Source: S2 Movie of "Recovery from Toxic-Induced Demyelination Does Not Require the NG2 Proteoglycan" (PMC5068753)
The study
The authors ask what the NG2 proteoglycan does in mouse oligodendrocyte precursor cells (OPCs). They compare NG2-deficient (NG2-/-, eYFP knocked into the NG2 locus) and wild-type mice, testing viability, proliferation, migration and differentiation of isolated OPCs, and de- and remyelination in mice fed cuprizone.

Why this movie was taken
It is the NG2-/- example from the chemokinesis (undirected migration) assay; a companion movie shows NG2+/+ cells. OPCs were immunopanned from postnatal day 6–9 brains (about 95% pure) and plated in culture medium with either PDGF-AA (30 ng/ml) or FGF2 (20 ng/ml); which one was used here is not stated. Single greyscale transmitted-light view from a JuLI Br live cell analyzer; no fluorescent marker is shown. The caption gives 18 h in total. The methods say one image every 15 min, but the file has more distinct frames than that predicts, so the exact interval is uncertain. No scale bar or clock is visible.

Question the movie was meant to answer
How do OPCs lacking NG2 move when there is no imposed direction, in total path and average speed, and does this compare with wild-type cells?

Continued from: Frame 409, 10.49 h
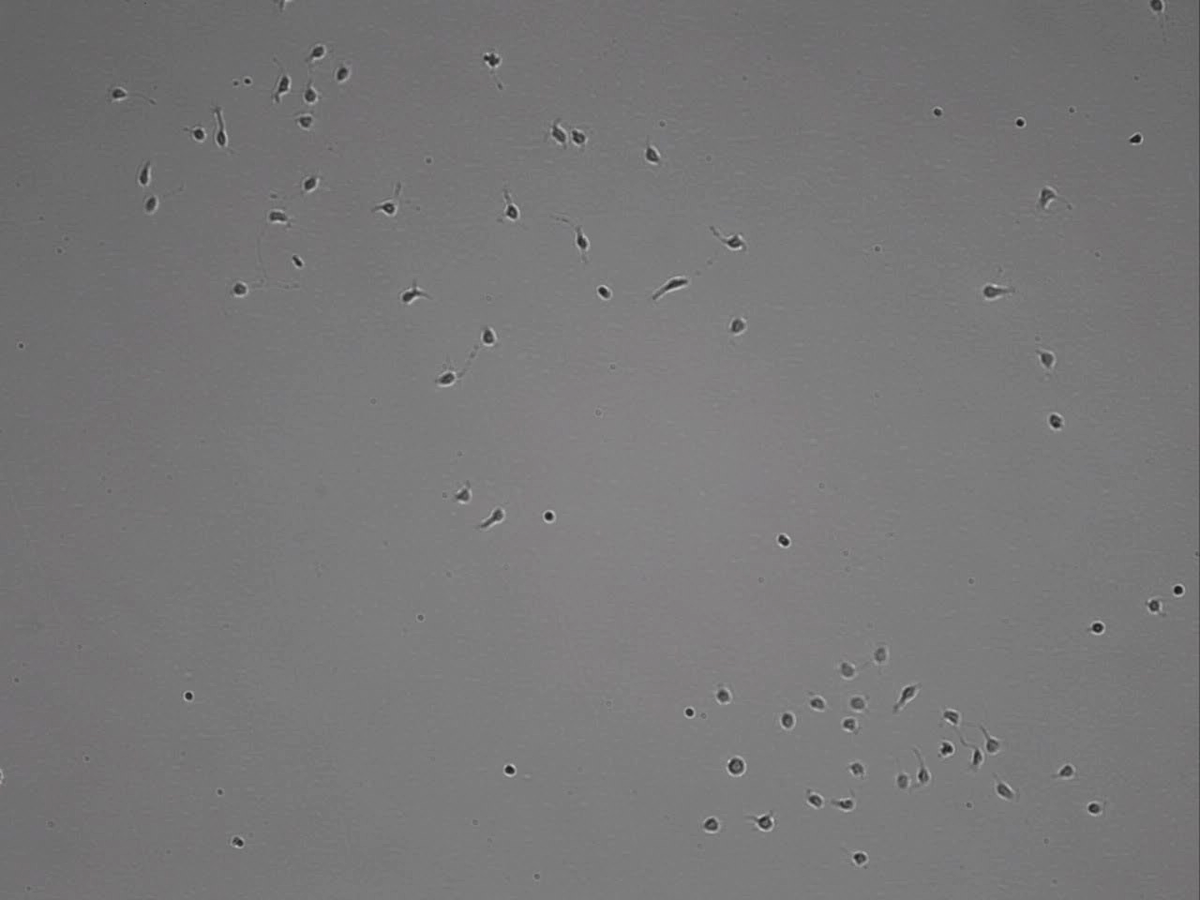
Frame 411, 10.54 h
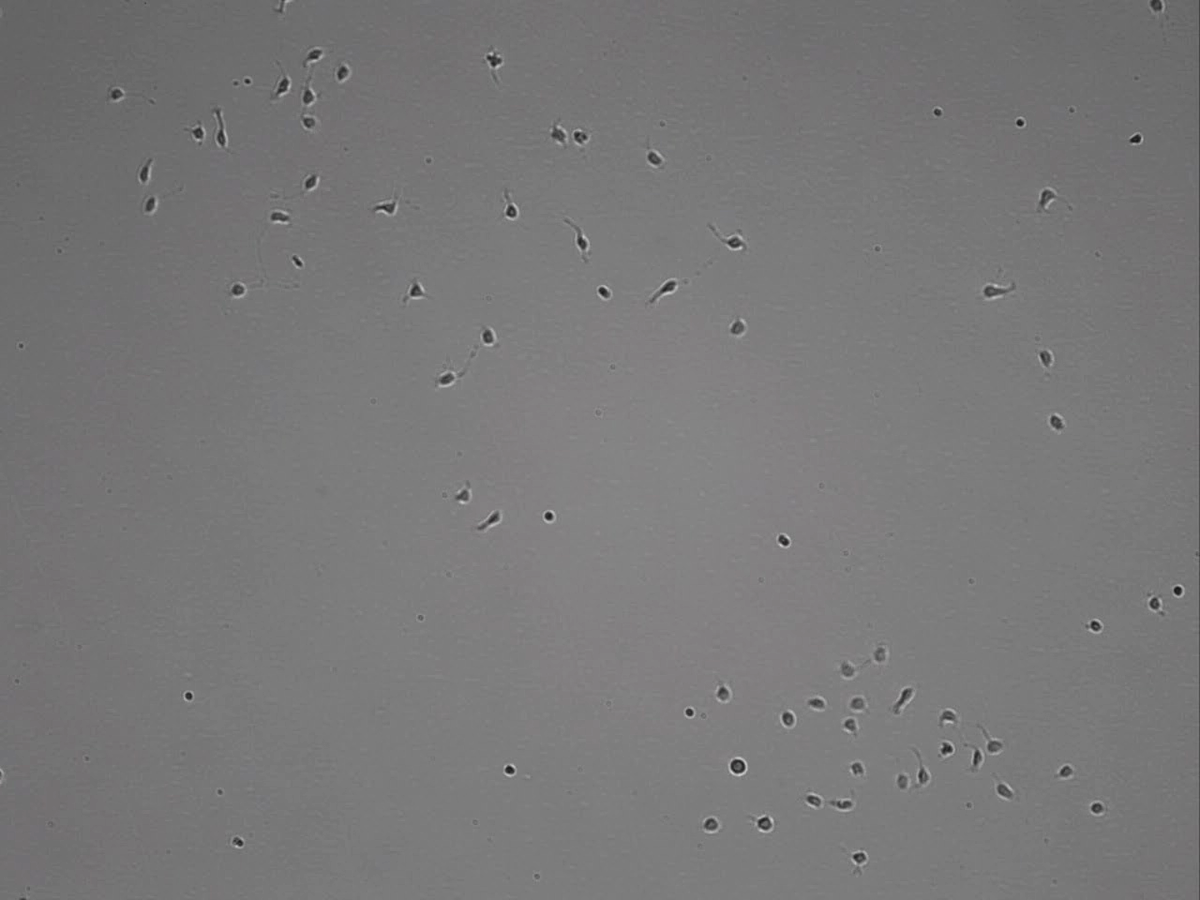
The NG2-/- OPCs mostly reshape their processes over this short step, while their cell bodies stay close to where they were. This fits the slow phase of saltatory movement, when actin-driven tips probe and form adhesions before contraction shifts the body. In the spread-out group, one cell now shows a long thin process on the side facing its neighbour, where only a short stub was clear before. Another draws its body up between its processes into a triangular shape, probably as tension is redistributed among its adhesions. The sisters remain joined by their beaded strand.

In the tighter group, the large round cell has darkened and its bright rim has sharpened, with little change in position. This strengthens the case that it is rounding for mitosis, probably through cortical stiffening, but it has not split. Nearby, a cell at the group's edge extends fine processes away from its neighbours. I see no clear completed division, and the small dark spheres stay fixed.

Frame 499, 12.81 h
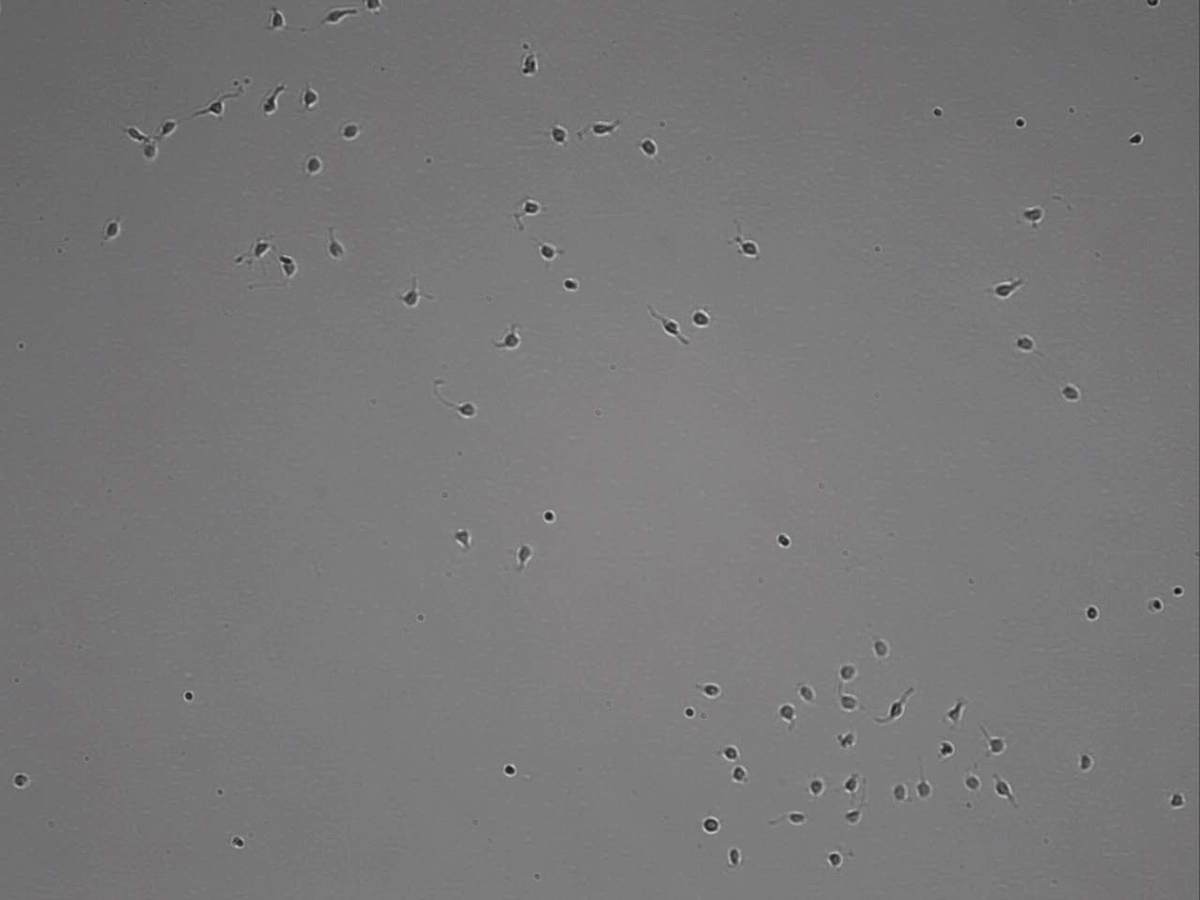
The NG2-/- OPCs combine saltatory migration with two more divisions, both in the tighter group. The large dark sphere splits early in the interval, confirming that it was rounding for mitosis. A neighbour withdraws its short processes, rounds and also divides, and its daughters soon separate. One bright-rimmed cell beside them still has not split, so roundness alone does not predict division.

A second product of the odd division fails: it loses its processes, rounds into a dark sphere, then shrinks and pales instead of dividing, which looks like death. Two of the three have now stopped, and only the third still changes shape.

In the spread-out group, two neighbours glide along fine processes already in place: one stretches into its long arched strand and moves down it, the other slides along its side process and keeps a bent tail. This again suggests that adherent processes serve as tracks. The strand between the sisters breaks and they go separate ways.

Another cell crawls up to a small dark body, touches it, then backs off. The body, motionless before, is carried two to three of its own lengths along with the retreating cell and is then left behind, so it was probably towed by cell traction. Not all the small dark bodies stay fixed, as I had said.

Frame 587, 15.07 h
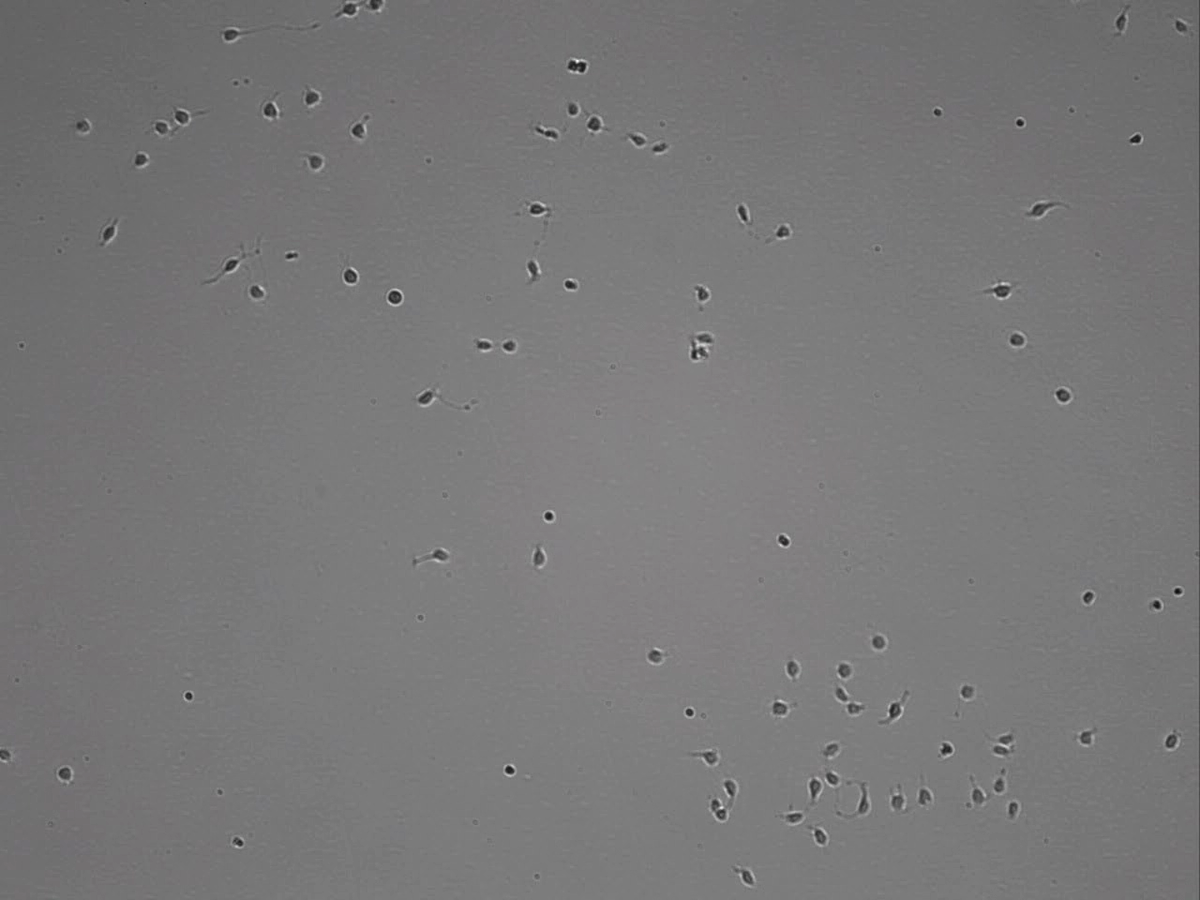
The NG2-/- OPCs enter a second burst of division in both groups, so the lull after 9.46 h was not an exit from the cell cycle. At least eight cells split. In the spread-out group one loses its processes, rounds, and becomes a doublet whose daughters separate within a few frames. A long bipolar neighbour has only just become a bright-rimmed sphere, so it is probably next. In the tighter group the bright-rimmed cell that had not split finally appears to divide, so its roundness may have been a prolonged prelude to mitosis. At least one division is a daughter dividing again: one of the sisters from the arched tail, which can be followed between the two events, divides about nine label hours after its own birth. OPC cycles elsewhere average about 22 to 28 h (PMC1481529), so the labels probably understate the elapsed time.

Migration continues in the others. The cell with a curved tail, the other arched-tail sister, creeps back along it, then jumps to near its far end, leaving a new beaded tail where it had been: another polarity reversal. At the group's edge, a cell moves off, drawing out a very long strand toward a neighbour.

One cell separates from a small dark body, either a small daughter or a dying fragment.

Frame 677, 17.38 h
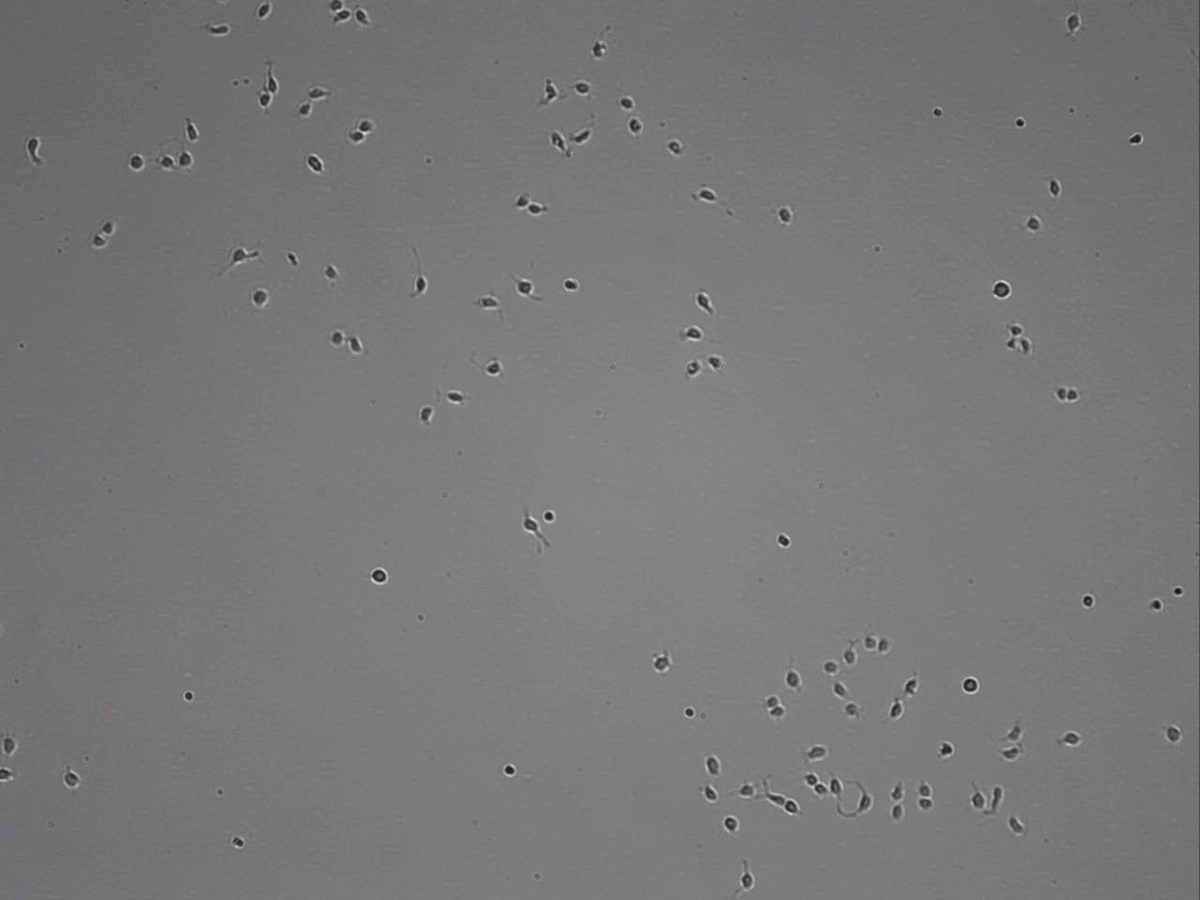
The NG2-/- OPCs sustain their second burst of division up to near the end of the recording, with about twenty cells splitting across both groups. The sphere I expected to divide does so promptly, as does its round neighbour. The cell with the long curved tail withdraws it, rounds, divides and separates its daughters, so both sisters of the arched-tail pair have now divided again. Three more cells have lost their processes and become bright-rimmed spheres, so they are probably entering mitosis.

Daughters return to saltatory migration. One sister draws out a long beaded strand, then its body slides back along the remaining tail, reversing front and rear. Two daughters from different divisions meet and sit side by side, so a close pair is not by itself evidence of division.

An isolated cell in the spread-out group withdraws its process, becomes a single sphere for a few images, then forms three lobes that become three small cells, with no neighbour involved. This is the second three-way division seen here and strengthens the case for occasional extra spindle poles. It is too rare an event for this field to show whether losing NG2 plays any part.

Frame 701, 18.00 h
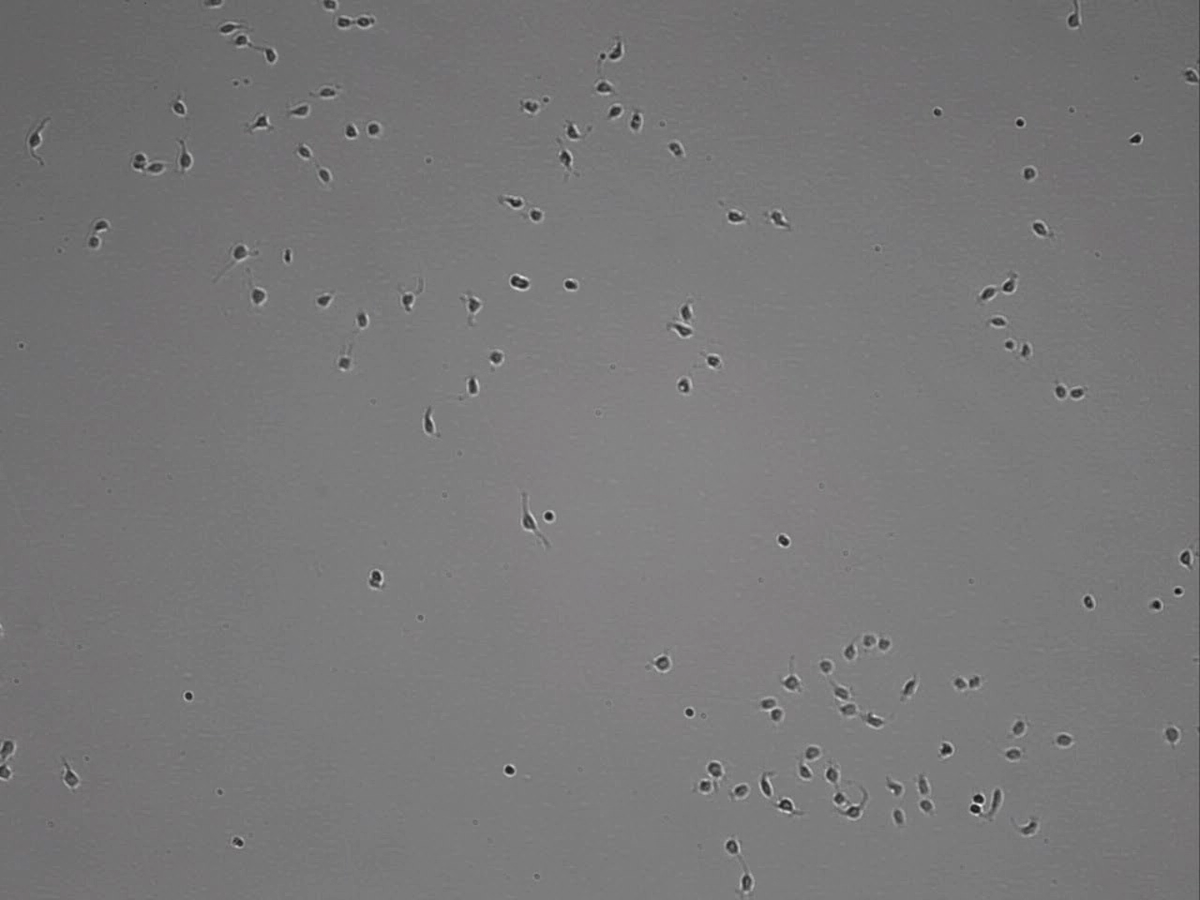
The NG2-/- OPCs are still dividing and migrating when the recording ends. All three bright-rimmed spheres become doublets, confirming that they were mitotic. Two pairs start to separate, while the third pinches into two lobes, relaxes into a single sphere of full size, then pinches again along a new axis and stays compact, so its first furrow probably regressed, as in some earlier divisions. In the spread-out group, a cell with processes loses them, becomes a sphere and splits within a nominal half hour, and an oval cell divides into daughters that draw apart. In the tighter group, another cell rounds beside its elongated neighbour and splits.

Between divisions, saltatory migration goes on. One cell pays out a long tail toward a neighbour, and by the last frame the tail has gone, retracted or torn. Another stretches along its axis, then its body compacts further along. Two close neighbours move apart, one with a fine process directed at the other.

Overall, OPCs without NG2 can polarise, reverse, crawl and proliferate. Whether they do so at normal speed needs tracked paths from the wild-type movie.

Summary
OPCs move by polarising: actin-driven process tips probe and adhere, and contraction probably pulls the body forward. Here NG2-/- cells started small, mostly with one or two processes pointing in varied directions; one probably divided while the light was lost (0.05–0.26 h). From about 0.46 h they crawled independently in jumps, stalling and then sliding along processes already laid down. By 2.57 h some reversed, with the old trailing process becoming the front.

From about 3 to 7.20 h many cells withdrew their processes, rounded, divided and resumed migration. Divisions fell to about six between 7.20 and 9.46 h, none clearly to 10.54 h and two by 12.81 h; a second burst then ran to 18.00 h. Process-bearing or dividing cells rose from about 30 to about 100. Most small dark spheres stayed put, so they were probably dead or quiescent; one was towed by a cell. The bare area between the groups filled only partly.

Label times are nominal. The film holds about 280 distinct images. Mitotic spheres last two to four images, and two traced sisters divided again after about 140 and 170 images. On the labels that is 8–15 minutes and 9–11 hours, short for mitosis and under half the OPC cycle of about 22–28 h reported elsewhere (PMC1481529, PMC3850904). At the 15-minute interval in the methods, the recording would span about 70 h. The true span is probably well above 18 h.

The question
Partly. Without an imposed direction, NG2-/- OPCs move saltatorily, in directions that differ between neighbours, with pauses, turns and reversals (0.46–1.59, 2.57, 9.46, 15.07 h). Path exceeds net displacement several-fold: in automatic tracks, net displacement is about a quarter of path.

The wild-type companion movie shows no clear difference. Mean step per image is about 1.8 pixels without NG2 and 1.9 with it, roughly a sixth of a cell-body diameter in both. Median displacement over 20 images is 12 and 11 pixels, and straightness is the same. This is one field per genotype, with no scale bar, an uncertain interval and tracks broken by division and contact. It therefore argues against a large motility defect but cannot exclude a moderate one, and it gives no speed in micrometres per hour.

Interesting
1. Old trailing processes serve as return tracks (2.57, 9.46, 15.07 h). Polarity could be switchable along a persistent microtubule-supported process. I am confident of the reversals but not of the mechanism. Test: image labelled actin, microtubules and centrosomes in both genotypes, and locally inhibit myosin at one end.

2. Divisions come in two bursts separated by a lull, and two sisters from the first burst both divided in the second, so the bursts are at least partly successive cycles. The wild-type field shows no matching lull. Shared growth-factor stimulation at plating may partly synchronise this field; one field cannot assign the difference to NG2. Test: lineage tracking with verified timestamps, a cell-cycle reporter and staggered growth-factor addition in replicate fields.

3. Two cells divided three ways (before 4.27 h and by 17.38 h), each a single sphere pinching directly into three lobes. Two of the first three products later became small, immobile and probably died (by 10.49 and 12.81 h), as unbalanced chromosomes might cause. I saw none among about 60 wild-type divisions, against two in about 50 here, too few to link to NG2. I am confident of the three-way splits, not of their cause. First furrows that relaxed before final separation also occurred in wild-type cells, so they are not a sign of NG2 loss. Test: faster imaging of labelled chromosomes and spindle poles, scoring frequency in both genotypes.

